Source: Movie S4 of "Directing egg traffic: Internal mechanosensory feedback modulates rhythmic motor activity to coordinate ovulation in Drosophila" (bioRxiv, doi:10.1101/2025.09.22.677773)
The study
The authors examine a pair of tmc-expressing multidendritic neurons in the lateral oviducts (mdn-LO) and ILP7-expressing neurons in the ventral nerve cord (VNC) of adult female flies, and ask what they do during egg transport.

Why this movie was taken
It belongs to the chemogenetic stimulation experiments. mdn-LO neurons express P2X2, an ATP-gated channel not native to flies, and ATP is added to the bath. The preparation is ex vivo and brain-less: VNC, oviducts and ovaries stay connected. ILP7 neurons carry a GCaMP calcium sensor (GCaMP6m in the text, GCaMP6s in one legend; brighter when calcium rises). It appears as a multicolour signal, apparently a heat-type scale, over a purple image that looks like transmitted light. The small circle at the top, presumably the ILP7 neuron region of the VNC, is enlarged in the round inset. White arrows are added in some frames. Structures are not labelled; frame interval, scale and moment of ATP addition are not given.

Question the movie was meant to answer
What, if anything, happens to the ILP7 neuron calcium signal and to the oviduct tissue when mdn-LO neurons are stimulated?

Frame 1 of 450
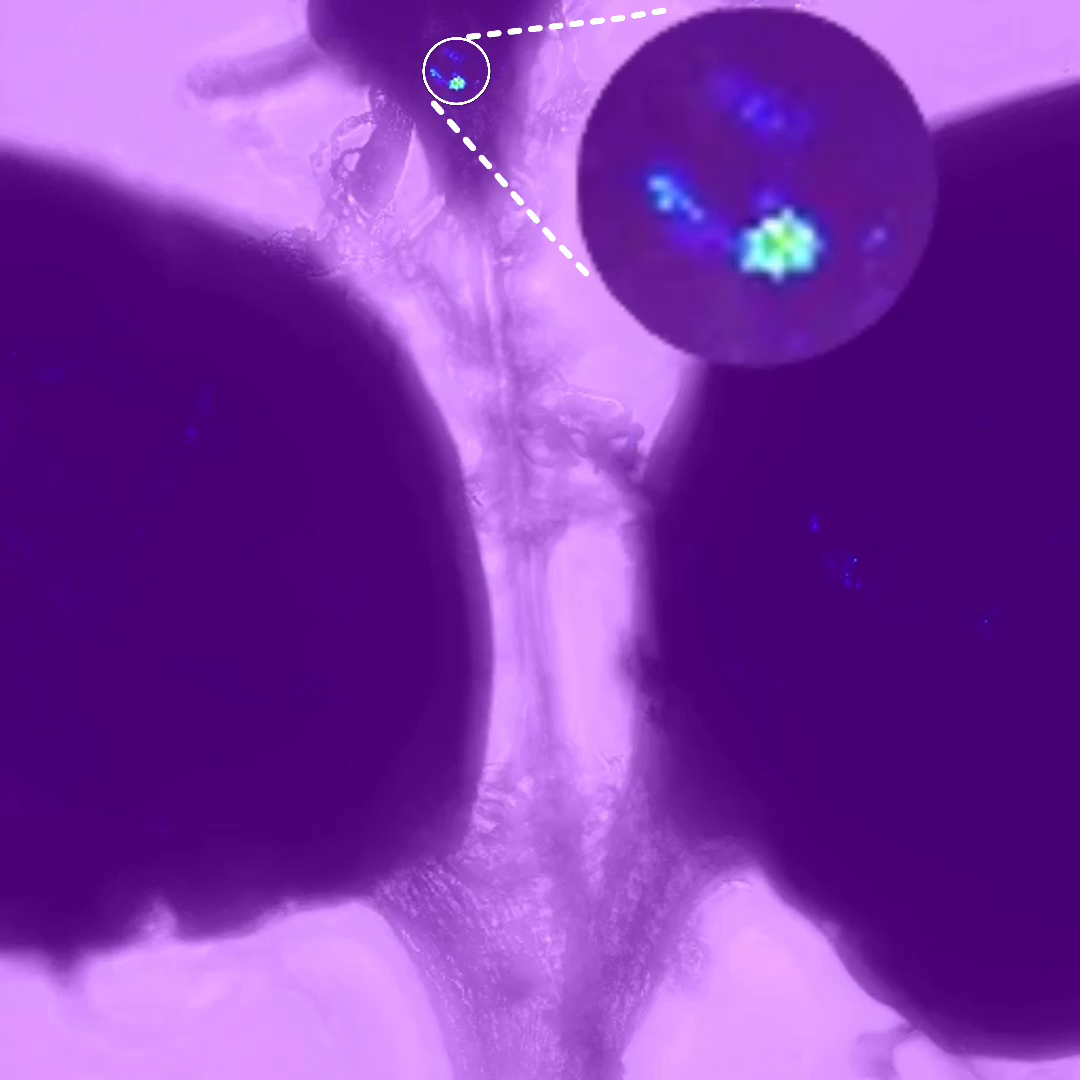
This is a fly's egg-laying circuit, reduced to its peripheral parts and the VNC. The two large opaque masses are the ovaries, packed with yolky eggs that block the light. Between them, fine nerve strands run from the tapered tip of the VNC toward a Y-shaped, finely striated tissue, probably the muscle-clad lateral oviducts merging into the common oviduct.

In an intact female, a released egg enters a lateral oviduct, and muscle contraction and relaxation move it through the common oviduct to the uterus. Earlier work shows that ILP7 neurons include motor neurons that innervate the oviduct. The mdn-LO neurons, with tmc expression and a place in the oviduct wall, are well suited to sense stretch. ATP should open P2X2, let cations in and depolarize mdn-LO without an egg having to stretch the duct. With the brain gone, any ILP7 response would have to arise through the VNC or peripheral routes.

For now the ILP7 neurons look unevenly active: one compact spot has a fairly strong GCaMP signal, while its neighbours are faint. This may be resting calcium, or simply differences in sensor level or focus. The oviduct looks narrow, with no obvious egg inside. This is probably baseline, but one frame cannot show whether ATP is already present.

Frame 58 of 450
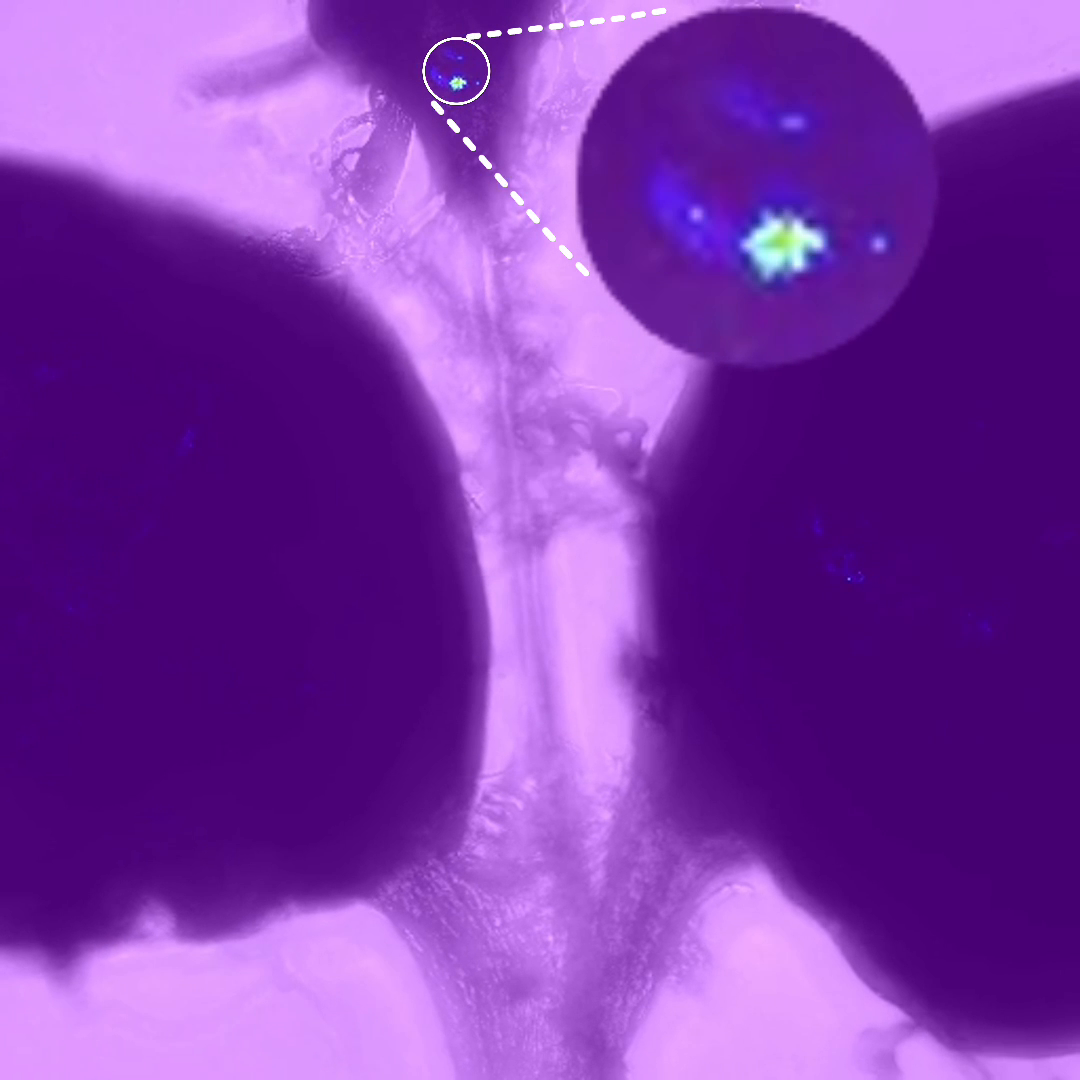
The ILP7 neurons show no clear response over this interval. GCaMP in the strongest spot flickers slightly but stays at about its starting level. The faint neighbour beside it loses some signal, while a small spot on the other side comes and goes. A shared excitatory drive onto the group should raise calcium in several cells together and hold it there, so these small, opposing changes fit resting fluctuation, noise or a slight focus shift better.

The oviduct also keeps its shape: the striated walls of the Y neither narrow nor bulge, and no egg enters. The ovaries do shift a little, with the outer edge of one drawing in slightly, and the soft tissue between them and the VNC moves too. Ovaries have a muscular sheath that can contract spontaneously in isolated preparations, so this may be weak intrinsic activity, though settling of the tissue would look similar. The system is probably still at baseline, or mdn-LO stimulation has not yet had a visible effect.

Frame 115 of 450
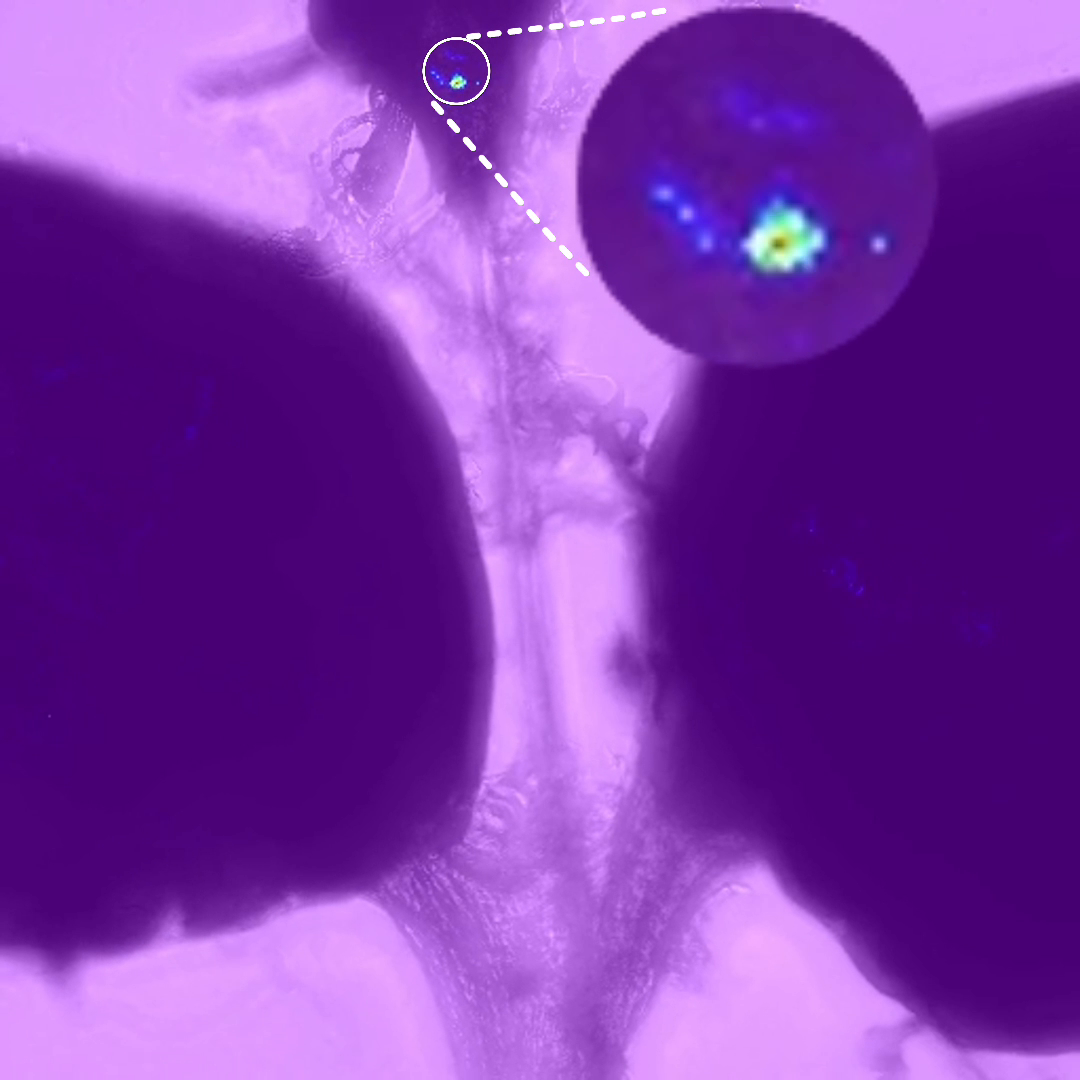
The ILP7 neurons are still near their resting level, with at most a hint of rising calcium. The strongest spot gains a small, hotter GCaMP core, but only at the end of the interval, after staying flat. The faint neighbour beside it shows several distinct points for much of the interval, where it was mostly diffuse before. A weak shared input could begin this way, yet the small spot on the other side still comes and goes, so noise or focus explains these changes as well. A real response should spread and persist.

The oviduct muscle shows no visible contraction or relaxation: the Y keeps its width and no egg enters. Only the ovary margins and the soft tissue bridging toward the nerve strands shift slightly, probably from weak ovarian sheath activity or passive settling. So nothing yet points to effective mdn-LO stimulation, although ATP could already be diffusing in.

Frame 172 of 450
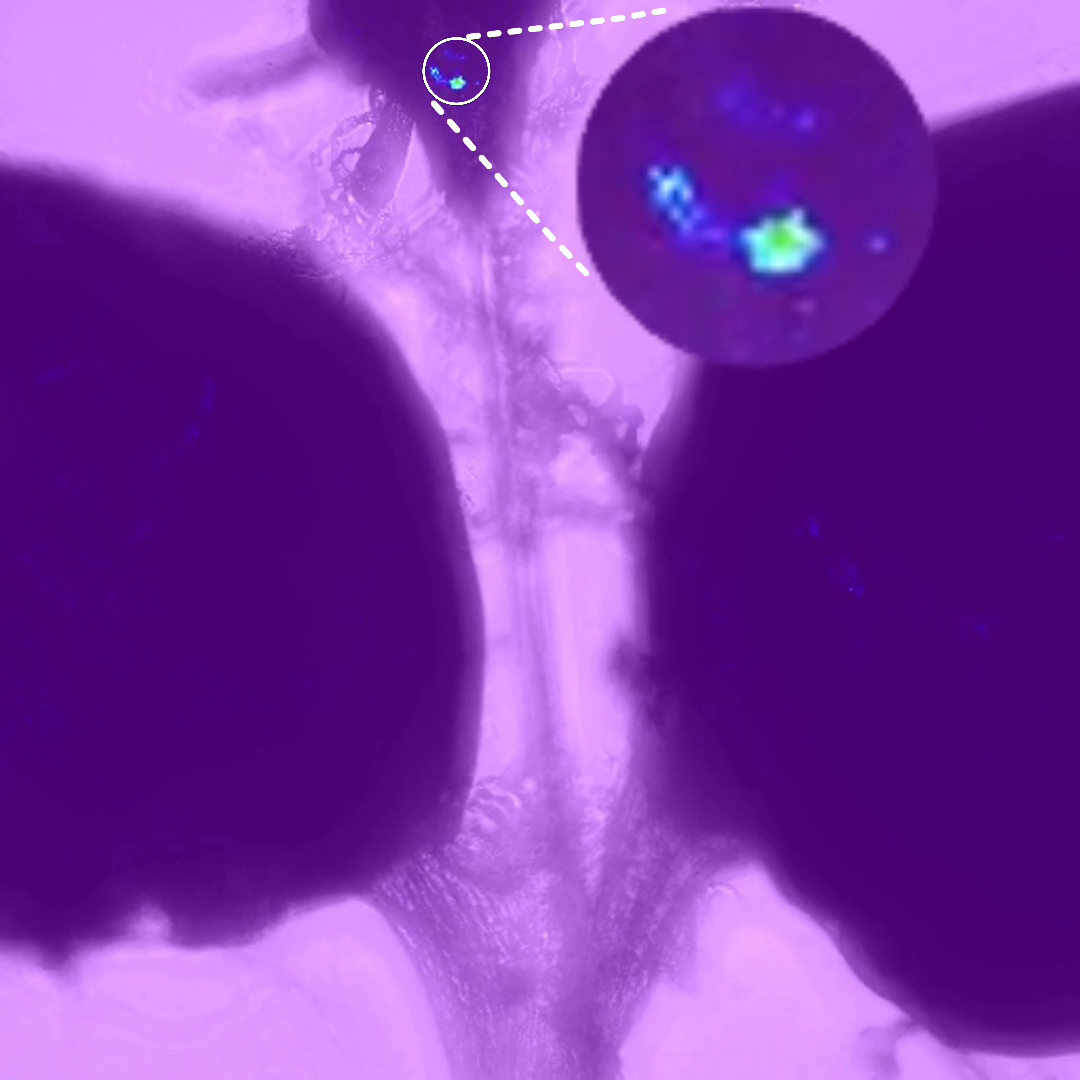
One ILP7 neuron, or a small cluster of them, may now be gaining calcium, but the group as a whole has not responded. GCaMP in the faint neighbour of the strongest spot stays near its earlier level for most of the interval, then becomes a denser, brighter patch over the last two views. The strongest spot loses its hot core and otherwise holds its level, so that core was a fluctuation. The small spot on the other side fades and returns. Weak input reaching one cell first could produce this pattern, as could spontaneous activity or a focus shift; persistence will decide.

One ovary draws slowly away from the midline, faster in the second half, and its lower margin shifts with it. Its upper margin also eases outward and then draws in again by a very small amount, as it did about 55 frames earlier. This looks like a weak, slow rhythm in the ovarian sheath, laid over gradual drift: isolated tracts contract spontaneously, with waves running over the sheath and down the oviduct (PMC1526757). The oviduct Y keeps its width and receives no egg, so any ILP7 change has not produced visible oviduct movement.

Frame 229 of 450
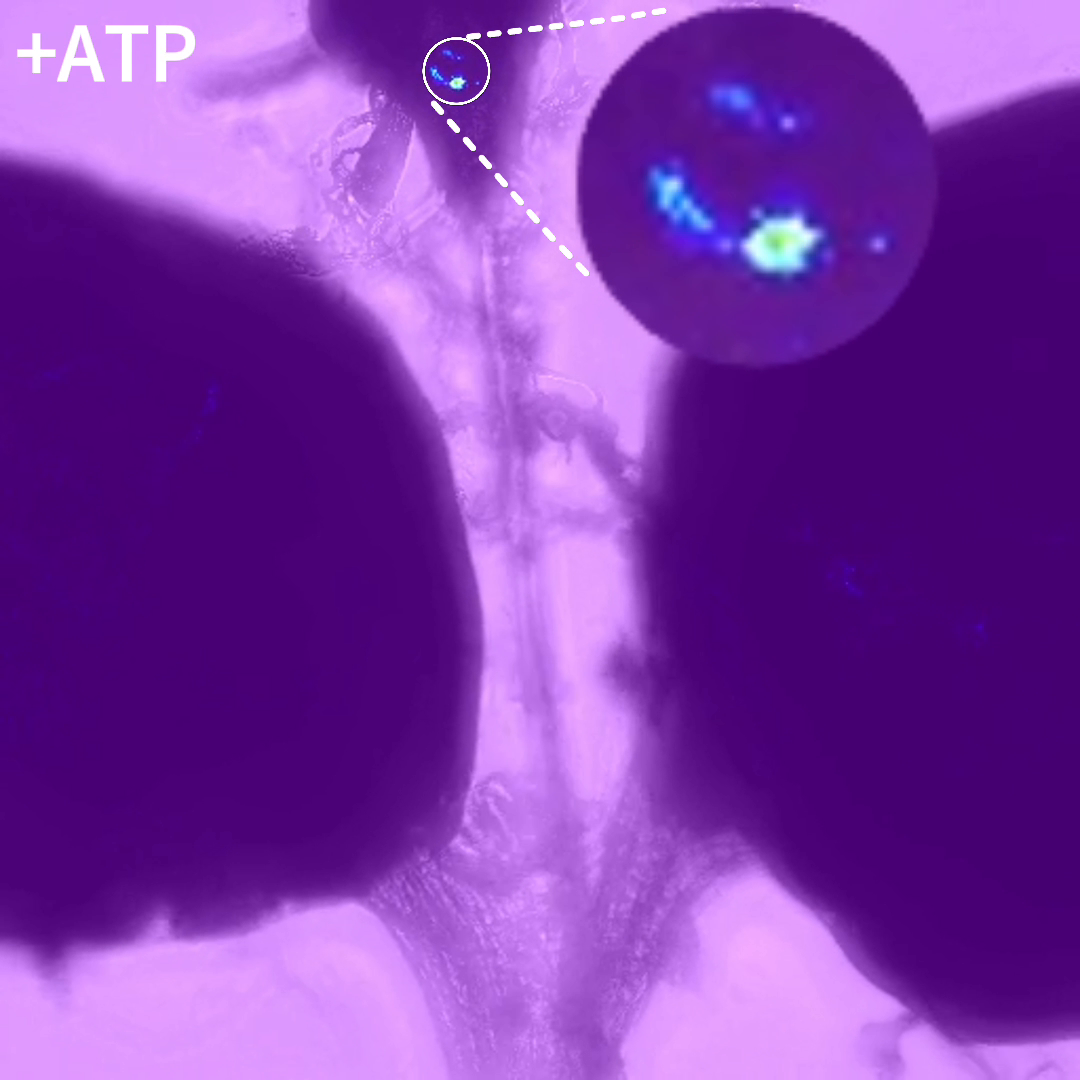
The experiment now enters its test phase: the +ATP label appears at frame 224, just before the end of this interval, so nearly all the activity so far is baseline. The ILP7 neurons' calcium had therefore been wandering before P2X2 was engaged, and the neighbour's gain that I considered as possible early input was more likely spontaneous activity or focus change. That patch dims, recovers and keeps varying, and stays slightly above where it began, while the strongest spot swells briefly about a dozen frames before the label and then falls back.

With the label, a dim group further up the VNC shows more GCaMP signal than in the preceding views. This could be the first ILP7 cells receiving drive from depolarizing mdn-LO neurons, but a change so close to ATP addition cannot be separated from flicker.

The oviduct Y keeps its width, with no egg entering. The soft tissue beside one ovary rearranges gradually, beginning before the label, so ovarian sheath activity or drift explains it better than stimulation.

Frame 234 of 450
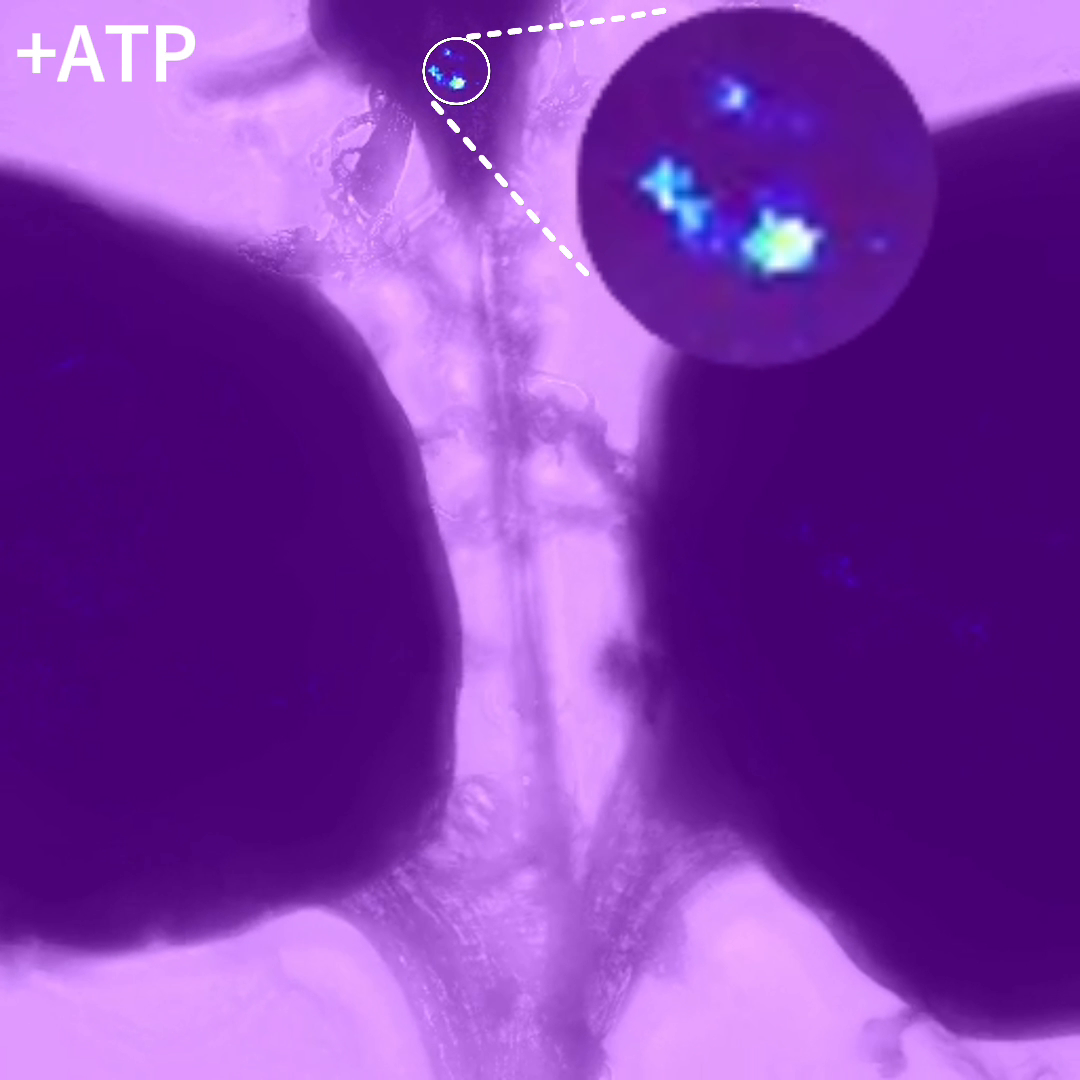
Soon after the ATP label appears, the tissue on one side moves faster than the slow baseline drift. From about frame 231 one ovary pulls steadily away from the midline while the other barely moves, and the near arm of the oviduct Y follows it, its outer wall shifting outward and the arm looking broader at its base. The top of the common oviduct is carried the same way. Muscle contracting in the ovarian sheath could do this, and relaxation of the oviduct wall would also let the arm spread. Fluid added to the bath could displace a loosely held ovary too, so the motion cannot yet be assigned to mdn-LO. No egg enters.

The ILP7 neurons now give a hint of extra drive, but mainly at one site. By the end, GCaMP in the neighbour is brighter than it was at any time in the baseline, and one point of the group further up the VNC also gains. The strongest spot stays within its baseline range, the upper group dips before it gains, and the small outlying spot fades. Weak mdn-LO input reaching the less active cells first would look like this, yet the gain still needs to persist.

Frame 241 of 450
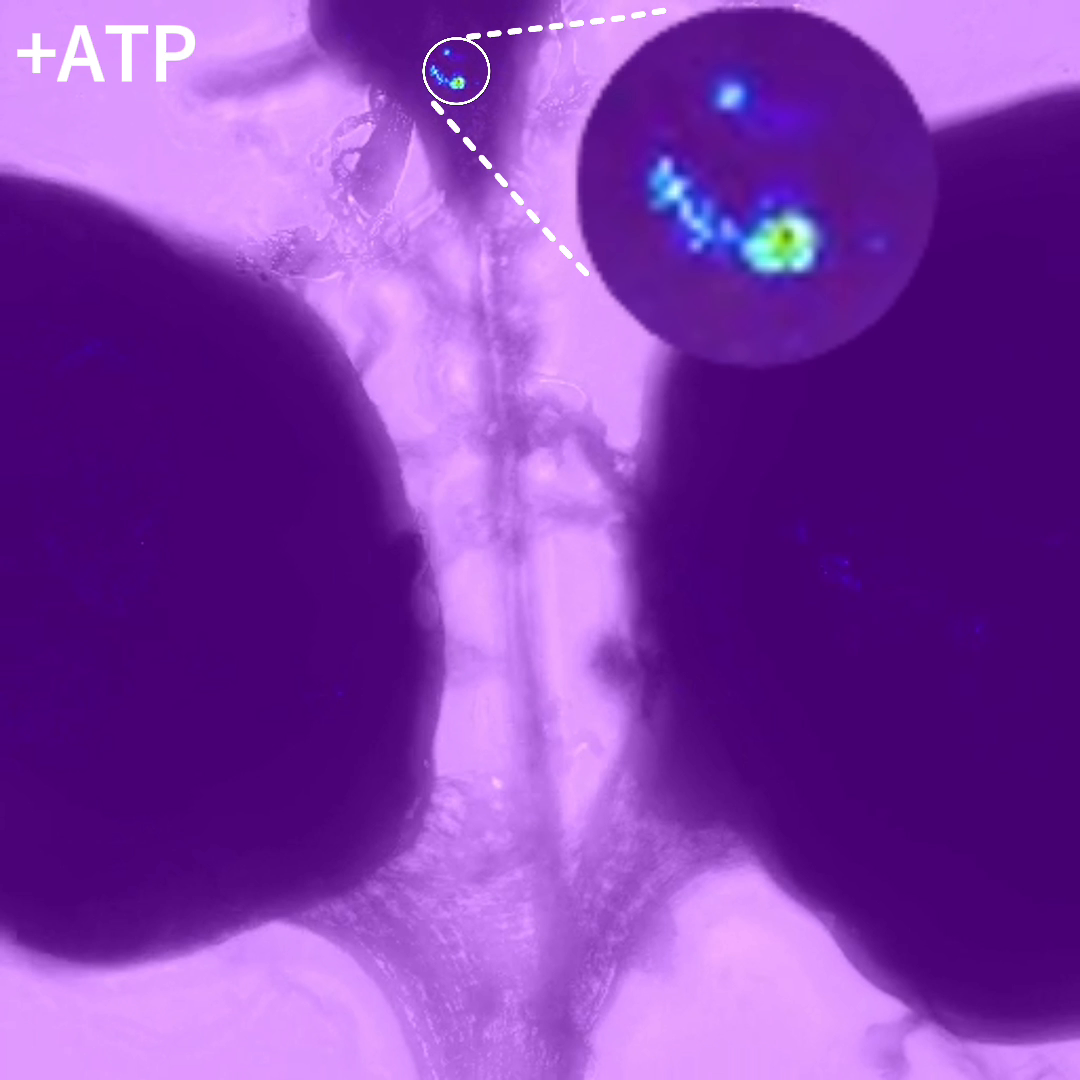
ILP7 calcium keeps its early gain after ATP, chiefly in the neighbour and at the point further up the VNC. Both stay above their baseline range through most of the interval. The strongest spot wavers and forms a hot core by the end, but it formed cores of that size before ATP as well, so this site alone is no evidence of a response. The outlying spot stays faint. Depolarized mdn-LO neurons could be driving some ILP7 cells weakly through the VNC, although the change is still small enough to be spontaneous.

The ovary that was pulling away continues to do so, and its smooth inner margin becomes notched, with a thin translucent bulge below the notch. Such local reshaping fits contraction of the ovarian sheath or shifting egg chambers better than fluid simply pushing the ovary, though rotation could also expose a new edge. The attached oviduct arm spreads further at its base, either stretched by the ovary or relaxing itself. The common oviduct and the opposite arm are carried along with little change of length, as expected if the ovary is dragging the oviduct. No egg enters. Calcium and movement overlap, but which drives which remains open.

